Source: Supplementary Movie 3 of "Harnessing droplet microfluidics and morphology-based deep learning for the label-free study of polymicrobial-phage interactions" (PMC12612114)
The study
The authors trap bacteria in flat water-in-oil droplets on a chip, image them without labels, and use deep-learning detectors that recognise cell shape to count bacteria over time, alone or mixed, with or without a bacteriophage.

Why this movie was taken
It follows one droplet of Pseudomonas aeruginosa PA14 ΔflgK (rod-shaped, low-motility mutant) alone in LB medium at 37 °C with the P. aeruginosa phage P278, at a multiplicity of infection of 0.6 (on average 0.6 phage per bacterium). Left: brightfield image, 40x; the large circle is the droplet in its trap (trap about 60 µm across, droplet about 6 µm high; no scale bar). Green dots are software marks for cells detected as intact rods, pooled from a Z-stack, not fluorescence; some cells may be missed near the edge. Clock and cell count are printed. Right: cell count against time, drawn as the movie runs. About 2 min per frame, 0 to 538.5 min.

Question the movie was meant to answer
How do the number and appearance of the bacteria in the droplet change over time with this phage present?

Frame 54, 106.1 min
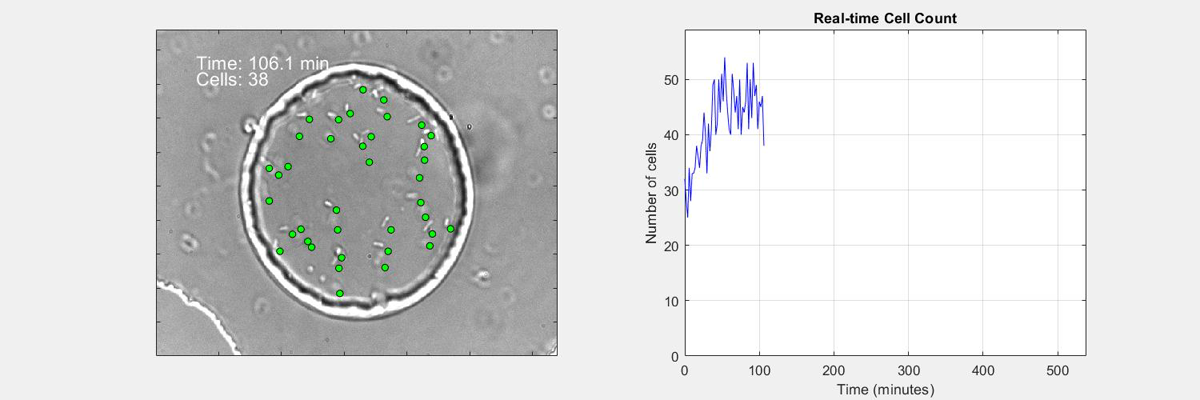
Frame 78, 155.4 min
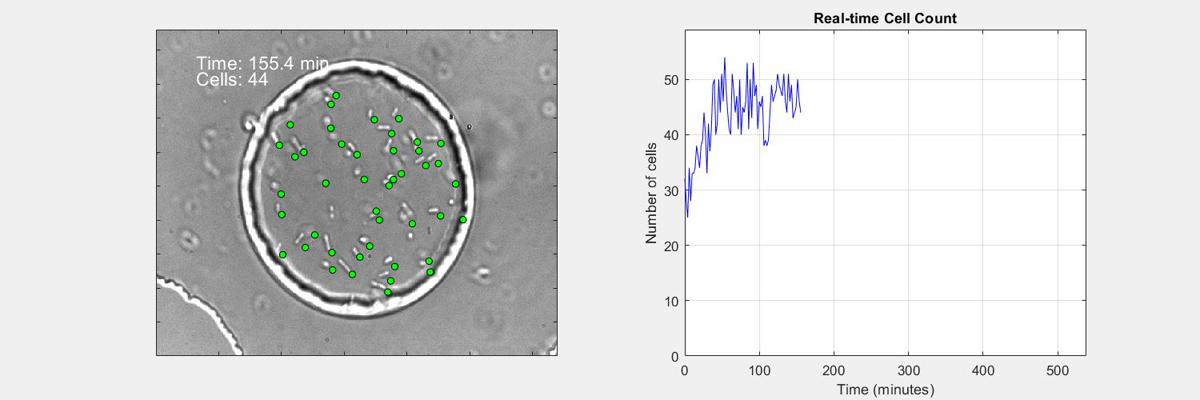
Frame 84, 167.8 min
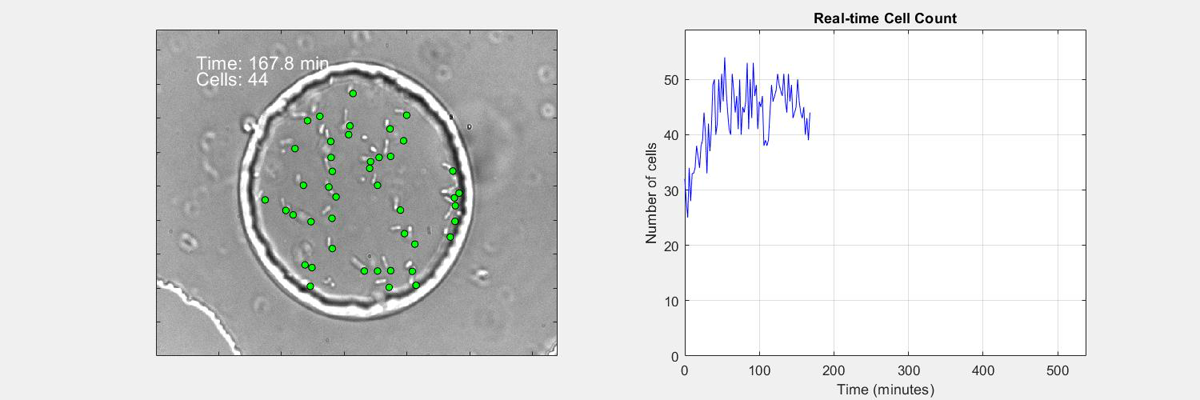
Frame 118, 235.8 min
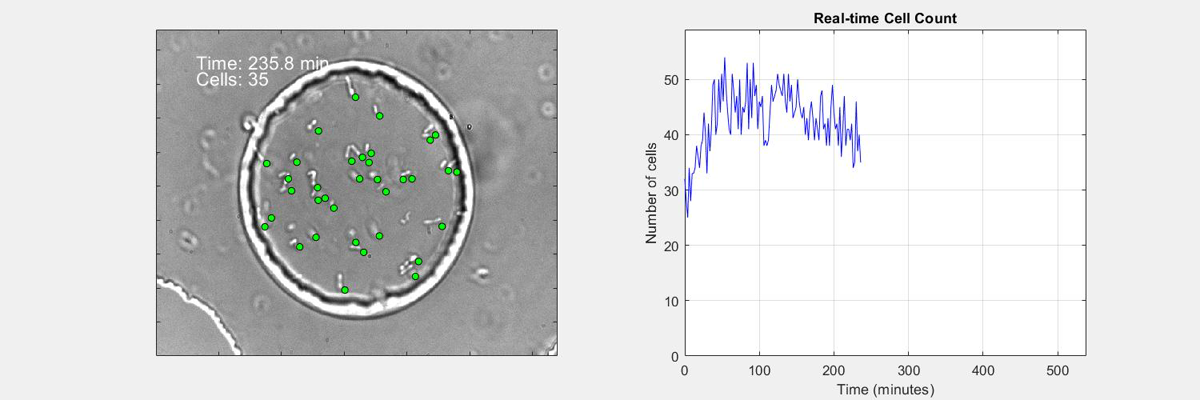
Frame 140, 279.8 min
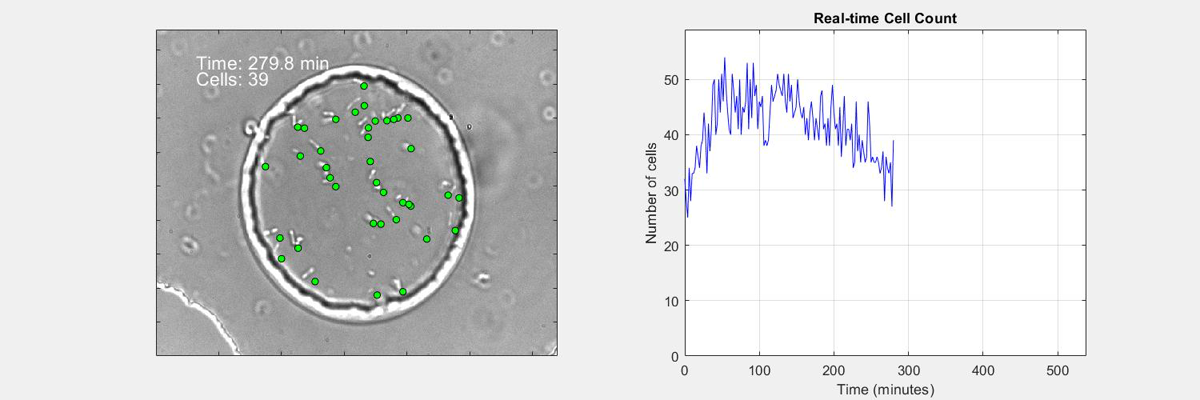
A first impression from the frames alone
The loss curve may be one round of infection with very spread-out lysis times, not self-amplifying cycles. Seen: after the stall, the count falls along a gentle, nearly straight slope from about 130 to 340 min, then more steeply to about 7 at 425 min, with no sharp early wave. The notes read the rising loss per cell as phage amplification. A population infected early, in which each cell lyses on a slow and highly variable internal clock, would also give a sigmoidal survival curve with rising risk per cell. The notes report that P. aeruginosa in the study's MOI 2.5 mixed droplet also fell only after about 320 min. Similar lateness at about four times the dose fits a clock better than waiting for virions to build up. Caveats: one droplet, undercounted clumps, and S. aureus present in the comparison.

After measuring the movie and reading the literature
Late droplet collapse: independent cell clock looks unlikely
Bacteria in a phage-treated droplet vanish slowly and then quickly, about ten times later than the phage's measured cycle, and sibling droplets collapse at such different times that an independent timer in each cell is unlikely, although what does set the time is untested.

What was not tested comes first: nobody measured which cells were infected, how many free phage there were, or the phage's cycle in droplets. The cause is inferred.

What the reader saw is real. In this one droplet, counts rise from about 32 to 47, drift from 48 at 130 min to 28 at 330 min, then fall to 6 by 430 min. Bright cell area, measured without the detector, follows the same course (r = 0.97). Loss per remaining cell is 0.2-0.3 % per minute until 335 min and 2.7 % after 380 min.

The reader suggested one round of infection in which each cell has its own slow, variable timer. Such a timer roughly fits this droplet, though two stages fit better. The stronger test is sibling droplets. Independent identical timers, averaged over some 40 cells, would bring 15 droplets to half-loss within 27-64 min of each other; 0 of 500 simulated sets reached 150 min. Supplementary Fig. 10A shows about 330 to 570 min, by eye, across some 13 distinguishable curves. Something shared inside each droplet probably sets the time. This does not exclude one round with droplet-wide timing.

Dose evidence is mixed. In monoculture, cells go in about 20 min at MOI 20, in hours at 0.6, and never fully at 0.2. That speaks against a dose-independent timer, but cultures and buffers differed and MOI 20 may be lysis from without. In the reader's favour, about 5 of 9 mixed droplets at MOI 2.5 also fall late, and at MOI 5 only 3 of 9 fall sharply by 100 min. First burst in bulk was about 37 min.

The reader was right to doubt simple amplification. With the measured latent period and burst, simulated droplets are half empty by 66-112 min for adsorption down to 1e-11 mL/min. A slowed version remains open: a 200 min latent period gives 342 min, with some spread between droplets.

The culture was dense and undiluted, growth was slow, and at MOI 0.2 survivors neither grow nor disappear for a day. I infer that host state or secondary infection delays lysis until a droplet-wide change. Related behaviour is known: lysis inhibition with synchronized collapse and phage pausing in dormant hosts. The authors add phage held in round cells.

The curves are already plotted in the paper. What remains is why collapse comes about ten latent periods late and at a different time in each droplet. An infection reporter and virion counts during the shelf would decide.

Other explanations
1. Independent, broad per-cell clock after one early round (the reader's idea), about 12 %. For: one smooth curve fits roughly as mean 335, SD 94 min; plain amplification is too fast; at MOI 2.5 in co-culture about 5 of 9 droplets (2, 5, 6, 7, 8) fall only after about 300 min, so the reader's dose comparison is not a fluke of Movie 4. Against: between-droplet spread; poorer fit than two stages; first burst measured at 37 min in bulk; monoculture timing shifts with dose, about 20 min at MOI 20 (6 droplets), 330-570 min at 0.6, no full collapse at 0.2 (6 droplets). Those doses are confounded: different cultures, half lysate buffer at MOI 20, and possible lysis from without. A single round whose timing is shared within a droplet is not excluded.
2. Ordinary amplification at the one-step parameters, about 8 %. For: rising risk per cell; lower dose is later. Against: simulation several times too fast; MOI 0.2 never clears.
3. Amplification slowed by phage sinks (debris, dead cells, phage held in round cells) or by a long latent period, about 30 %. For: a 200 min latent period gives half-loss at 342 min with SD 36 between droplets; the authors propose delayed release from round cells; round bodies are seen. Against: even adsorption of 1e-12 mL/min gives only 158-227 min with the 37 min latent period.
4. Detector artefact, under 5 %: bright area tracks counts.

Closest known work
PMC12612114 (source, opened): the same curves, plotted per droplet; lysis-time spread not analysed.
PMC6832632 (opened in part), nearest mechanism: T-even lysis inhibition, lysis delayed by hours in dense infected cultures, then a synchronized collapse triggered by virions. Same: long delay, then fast fall. Differs: T-even phages; nothing shows P278 does this.
PMC10761892 (opened in part): most tested phages adsorb to deep-dormant bacteria and pause; Paride replicates in P. aeruginosa. Differs: deep starvation, not droplets.
PMC10703435 (opened in part): same group, E. coli with T7, MS2 and Qbeta in droplets; severe loss with T7.
PMC11409504 (opened in part): P. aeruginosa with LUZ19, latent periods 11-46 min; infected share nearly 100 % at 120 min (PAO1), about 85 % at 180 min (PAK).
PMC12991254 (opened in part): simulated lysis-time variability, with SDs of minutes in the passages read.
PMC13121708 (opened in part): droplet phage assay; no matching late collapse in the passages read.
Search abstracts only: PMC13371907, PMC13483400, PMC5014867, PMC7182436, PMC11257392.
Left as new: only the unexplained timing (about ten latent periods late, different per droplet), which is plotted but not discussed.

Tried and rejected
First image measurement returned nothing and was rerun on a crop. Detector artefact rejected by area measure. Cell enlargement: no clear trend. Single-clock curves outperformed. Plain amplification simulated and too fast; adsorption constants were assumed because none was measured. My first view that Movie 4's lateness was unrepresentative is withdrawn: about 5 of 9 MOI 2.5 droplets fall late. Likewise only 3 of 9 MOI 5 droplets fall sharply by 100 min. Half-fall times and droplet tallies were read by eye from overlapping curves, not digitised. Single cells were not tracked because they move between 2-min frames.

